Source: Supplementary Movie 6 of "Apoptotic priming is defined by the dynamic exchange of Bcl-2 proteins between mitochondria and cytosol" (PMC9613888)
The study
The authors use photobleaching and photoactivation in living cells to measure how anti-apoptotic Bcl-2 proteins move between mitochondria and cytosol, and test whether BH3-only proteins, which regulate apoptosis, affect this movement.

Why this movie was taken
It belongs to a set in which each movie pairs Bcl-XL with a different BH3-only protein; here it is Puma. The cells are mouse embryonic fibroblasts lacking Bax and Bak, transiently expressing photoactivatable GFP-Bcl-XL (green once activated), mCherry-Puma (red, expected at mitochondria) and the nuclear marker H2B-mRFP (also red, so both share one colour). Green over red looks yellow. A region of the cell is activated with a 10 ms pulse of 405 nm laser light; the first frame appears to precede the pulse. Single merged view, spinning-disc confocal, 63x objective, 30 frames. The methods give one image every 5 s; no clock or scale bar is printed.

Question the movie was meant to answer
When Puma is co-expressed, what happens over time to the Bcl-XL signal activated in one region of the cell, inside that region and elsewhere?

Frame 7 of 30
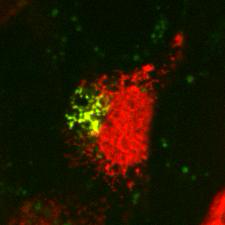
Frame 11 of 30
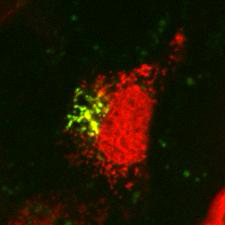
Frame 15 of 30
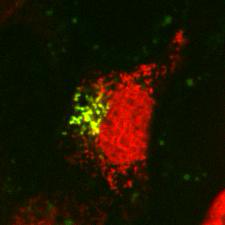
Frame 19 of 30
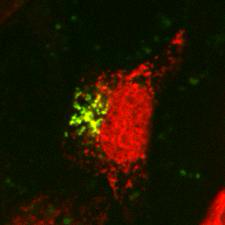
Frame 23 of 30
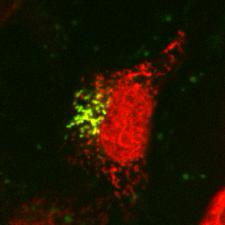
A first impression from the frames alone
Activated Bcl-XL stays on its original organelles for two minutes, with no visible mobile fraction even in the first image. Seen: the patch appears at frame 6 without cytosolic haze and keeps most of its signal to frame 30, while distant Puma-bearing bodies gain no clear signal. Known: without a BH3-only partner, about half of Bcl-XL exchanges within tens of seconds. Inference: almost the whole tagged pool is locked on the membrane, not just slowed. Puma would then have to be present in sufficient excess, or each Puma would have to immobilise more than one Bcl-XL, for example by clustering. The movie answers the main question but does not settle the stoichiometry.

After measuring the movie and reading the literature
Puma holds Bcl-XL on its original mitochondria
In the one cell filmed with Puma, light-tagged Bcl-XL stayed almost entirely on the mitochondria where it was tagged for two minutes, as the source paper already reports and plots.

Bcl-XL normally shuttles between the mitochondrial surface and the cytosol. This movie asks whether Puma stops it. The first reader saw tagged Bcl-XL stay put with no mobile fraction, and inferred that Puma is in excess or holds several Bcl-XL each.

What cannot be tested comes first. The files contain no Puma mutant, no calibrated Puma dose, no bleach control and nothing beyond two minutes. Cause, stoichiometry and true immobility are therefore untested here.

The observation holds in the single Puma cell (1 of 1). The patch keeps 86-88% of its signal for two minutes. Mitochondria more than 40 px away gain 0.26% of patch brightness, and green never begins to follow their pattern. Adding a synthetic 5% of the patch signal would have shown; 2% would not. The same test rises steeply in the Noxa movie, from -0.007 to 0.671. Cytosolic haze at frame 6 is absent beyond 20 px.

Some measurements go against the strong wording. Close to the patch there is weak signal from frame 6 that I read as edge and blur but cannot resolve. At 20-40 px mitochondria rise slowly from 0.35 to 1.40%, and the nucleus to nearly 1%. Together this reaches roughly 5% of the patch signal, so a few percent of slow exchange remains possible. An unactivated neighbour drifts by a similar amount, so some of it may be background.

Across the five other movies, one cell each, retention is strong in 3 of 3 with tBid, Bim or Bad, and weak with Bcl-XL alone or Noxa. This supports binding by Puma as the cause, by comparison only.

The interpretation is partly supported. Slowed release fits; 'locked' is not shown. In MCF10A cells Puma reduces Bcl-XL recovery only partly (Fig. 3A). Clustering is unnecessary: excess overexpressed Puma binding one-to-one would do, and Puma's second contact with Bcl-XL (PMC10185343) could add tightness.

The source paper reports the result. Fig. 2A shows this very cell and plots Puma as the best-retained condition, about 78% at 120 s with 40 cells per condition, against about 41% for Bcl-XL alone; the text says so. The half-mobile baseline and stabilisation by a partner were already known from the same group, with Bax (PMC3594749). What remains new is a one-cell limit on signal reaching other mitochondria. It is a real effect and the movie's intended, published answer, so I score it low.

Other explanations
(a) Simple one-to-one capture by excess Puma (about 75% among stoichiometry options): ordinary under transient overexpression. Untested: the red channel is uncalibrated and shared with H2B.
(b) Multi-molecule clustering by Puma (about 10%): no pixel evidence for it; not tested.
(c) Tight two-site binding through BH3 and the Puma C-terminal sequence (PMC10185343): would explain slow release without clustering; compatible with (a); untested here.
(d) Poor connection between fragmented mitochondria as sole cause (about 5%): cannot block exchange through cytosol. Untested directly.
(e) Artefact of codec, display, clipping or autofluorescence (about 2%): against it, checks. Codec colour bleed does limit sensitivity near the patch.
(f) Dim cell hiding escaped signal: Puma activated signal is lower than Noxa (110 against 152 grey levels) but higher than Bad (92); bounded at about 5%, less well within 20 px of the patch.

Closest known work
Nearest: PMC9613888 (source, opened): same cell, same result, plus population curve. What is left as new is only a one-cell bound (about 5%) on signal gained away from the patch.
PMC3594749 (opened): same group; about half of Bcl-XL mobile, t1/2 near 20 s, also in DKO MEFs; Bax lowers the mobile fraction. Same principle, partner Bax rather than Puma.
PMC10185343 (opened at passages): Puma binds Bcl-XL by BH3 and C-terminal sequence; says BH3-type binding is often but not always binary; no mobility measurement found; exogenous Puma mainly at ER.
PMC6414199 (not opened; abstract opening): Bim double-bolt lock.
PMC5864878 (opened at passages): model of Bax and Bcl-XL shuttling, no Puma measurement seen.

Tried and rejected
Whole-field green sum as a conservation test in the Puma movie: too noisy. Haze with a mask starting 8 px from the patch: gave a positive rise, in conflict with my earlier reading; distance bands showed it confined mainly to within 20 px. Texture test from 12 px outward rose from 0.027 to 0.052 at frame 6, then 0.041: bands place the initial rise in the 12-20 px edge zone. Texture is insensitive in the tBid movie (0.095 before, 0.092 at end, though mean rises 2.7%), so it is not relied on alone. Stoichiometry from red intensity: rejected, uncalibrated and shared with H2B.

